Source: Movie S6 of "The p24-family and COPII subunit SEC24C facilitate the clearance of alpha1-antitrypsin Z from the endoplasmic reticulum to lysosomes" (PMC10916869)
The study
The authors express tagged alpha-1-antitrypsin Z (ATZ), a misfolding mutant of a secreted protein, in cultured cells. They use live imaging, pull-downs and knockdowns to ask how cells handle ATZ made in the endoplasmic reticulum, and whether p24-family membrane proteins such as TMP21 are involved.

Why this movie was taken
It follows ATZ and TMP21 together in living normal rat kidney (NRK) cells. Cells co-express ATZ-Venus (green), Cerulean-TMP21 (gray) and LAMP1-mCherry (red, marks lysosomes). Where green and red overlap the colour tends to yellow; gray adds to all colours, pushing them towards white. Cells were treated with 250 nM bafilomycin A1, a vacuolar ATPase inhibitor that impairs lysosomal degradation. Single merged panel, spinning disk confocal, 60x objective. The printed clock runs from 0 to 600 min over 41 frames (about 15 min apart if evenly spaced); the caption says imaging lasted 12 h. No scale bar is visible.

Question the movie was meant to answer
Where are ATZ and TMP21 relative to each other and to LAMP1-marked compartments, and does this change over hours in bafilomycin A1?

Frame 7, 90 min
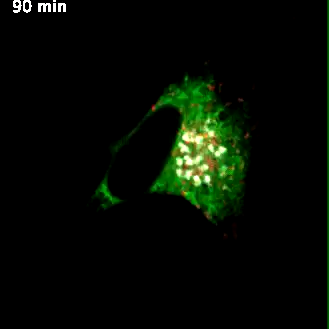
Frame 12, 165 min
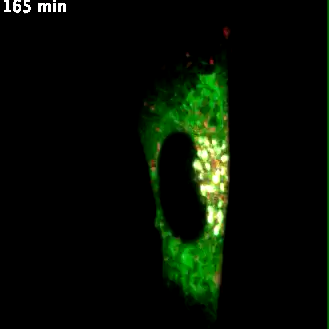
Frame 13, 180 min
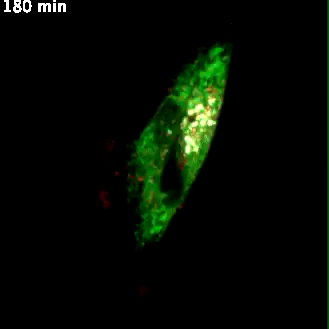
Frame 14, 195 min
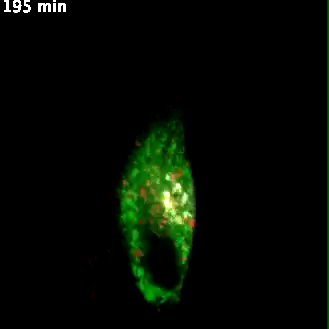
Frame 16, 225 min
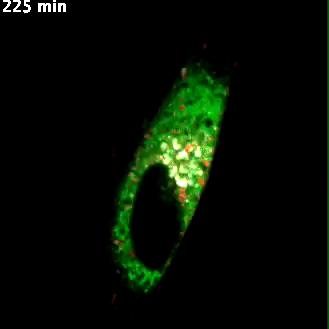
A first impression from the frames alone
TMP21 membranes seem first to mix with LAMP1 and ATZ, then to separate again from the LAMP1-rich bodies. Frames: TMP21 structures are near-neutral white at 0-45 min and lean toward ATZ plus LAMP1 at about 60-165 min. From about 420-435 min the bodies at the nuclear pole become pale with ATZ but little LAMP1, while flank and front bodies still lean strongly toward ATZ plus LAMP1. Both signatures coexist in the same late frames, so uniform mCherry bleaching cannot explain the split. The intermediate period is uneven, since many bodies look near-white again at 225 min. Inference: one mixed endomembrane pool may resolve into a Golgi-like ATZ-TMP21 compartment and lysosomes holding ATZ. Alternatives are newly made LAMP1 passing through the Golgi, rising transient expression of the markers, or changed crowding.

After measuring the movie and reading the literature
Late TMP21–LAMP1 colour split; earlier mixing unproven
In one bafilomycin-treated cell, TMP21 bodies at the nuclear pole finish poor in the lysosome marker LAMP1 while those farther out are rich in it, but whether the two membranes truly mixed earlier cannot be told from this single-plane, clipped, merged movie.

What could not be tested comes first: no raw channels, z-stacks, Golgi marker or vehicle control exist here, and bodies cannot be followed over 15 min gaps. Cause and organelle identity are therefore inferred.

TMP21 begins as a cluster beside the nucleus, as expected of a p24 protein cycling through the early secretory pathway. Unmixing the merge shows the reader's colour sequence in this one cell: median LAMP1 on TMP21 rises from 26 to 61-67 at 165-210 min, then falls to 41-50.

Whether that is true mixing is unresolved. At 90 min, shifting the TMP21 mask leaves LAMP1 almost unchanged, 58 against 57, whereas at 450 min it is 64 against 43. Association at the level of bodies is thus weaker in the supposed mixing than in the supposed separation, which favours overlap by haze and neighbours. But a body excess of 6-8 remains at 120-210 min, the gap between on-body and between-body LAMP1 peaks at 165 min, and red clipping hides bright overlap. Compaction alone fails, since the cell is smallest at 0 min, when LAMP1 is lowest; summed LAMP1 also doubles by 165 min.

The late split is the claim I keep, narrowly: 1 cell. Pole LAMP1 of 25 against 53-72 outside, at similar TMP21, is clear in 2 of 6 late frames (585 and 600 min). One frame, 570 min, goes against it and three are unusable because the cell moved off the boxes. Radial profiles are clear at 600 min, weaker at 480-570 and absent at 435. Neighbouring bodies share LAMP1 ratio in 7 of 7 sampled frames from 420 min and 2 of 14 before, partly because there are more bodies. ATZ in pole bodies is uncertain because green clips.

By eye, both comparable movies end with LAMP1-poor inner and LAMP1-rich outer bodies; the numbers support this in S7 but not S5. Neither excludes an earlier mixed phase: S7 starts pinkish, and S5 shows a mild rise and fall largely matched by its null.

My reading, at about 50%, is a standing Golgi-like TMP21 pool beside lysosomes that fill with TMP21 and ATZ. The paper states the lysosomal part and shows this cell in Figure 3E, where the split is visible but not discussed. The Fig S2 image was not opened. Figure hours and stamped clock disagree by eye, and TMP21 falls 40% between frames 12 and 13, so later clock times should not be used for kinetics.

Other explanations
1. Rising marker expression or more cell in the plane (about 20%). For: summed LAMP1 126 to 262, ATZ 403 to 1053, TMP21 189 to 299 between 0 and 165 min. Against as sole cause: late split is within single frames.
2. Newly made LAMP1 passing through the TMP21/Golgi compartment (about 15%). For: LAMP carriers leave the TGN (PMC11809577); body excess of 6-8 at 120-210 min; 165 min gap. Against: slope near zero and 58 vs 57 at 75-105 min.
3. A truly mixed pool that later resolves (about 10%). For: time course. Against: shifted-mask association is higher late than in the middle period.
4. Focus change or omitted frames (about 5% alone, likely contributor). For: TMP21 sum falls 299 to 178 to 148 at frames 12-14; oblique nucleus in frame 13; clock mismatch. Against: rise starts by frame 5.
5. Hidden division in that gap: legend mentions division at 8 h, but panel E shows one cell then, and the nucleus looks large by frames 15-16. Not tested; nuclear segmentation failed.
6. Bleaching or display scaling: cannot by itself give pole/outer differences in one frame; scaling cannot be excluded for the time course.

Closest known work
Nearest: PMC10916869 (source, opened in part): same cell; reports TMP21+ATZ in LAMP1 bodies and ERGIC53-associated ATZ. What is left as new: only the uncommented late pole/outer LAMP1 difference, clear in 2 frames of 1 cell.
PMC11809577 (opened, passages): biosynthetic LAMP carriers leaving the TGN; supports rival 2; no TMP21 or ATZ in passages read.
PMC12578312 (opened, passages): ATZ accumulates in LAMP1 endolysosomes in bafilomycin; same endpoint, no p24 imaging in passages read.
PMC11414720 (not opened, abstract only): TMED9 traps misfolded cargo in the early secretory pathway.
PMC12052135 (not opened, abstract only): TMED9 in misfolded GPI-protein export to the Golgi.
Six searches gave no mix-then-separate report; not exhaustive.

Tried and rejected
Median colour ratio alone (cannot separate haze from bodies). ATZ per body (too few unclipped bodies early). Automatic nuclear area (failed in most frames). Fixed late boxes: 3 of 6 frames had 0-20 pole pixels and 1 of 6 went against the split. Simple compaction as the cause of the LAMP1 rise: rejected as sufficient, because the cell is smallest at 0 min. My earlier statement that S5 and S7 show no mixed phase and no rise and fall: withdrawn.

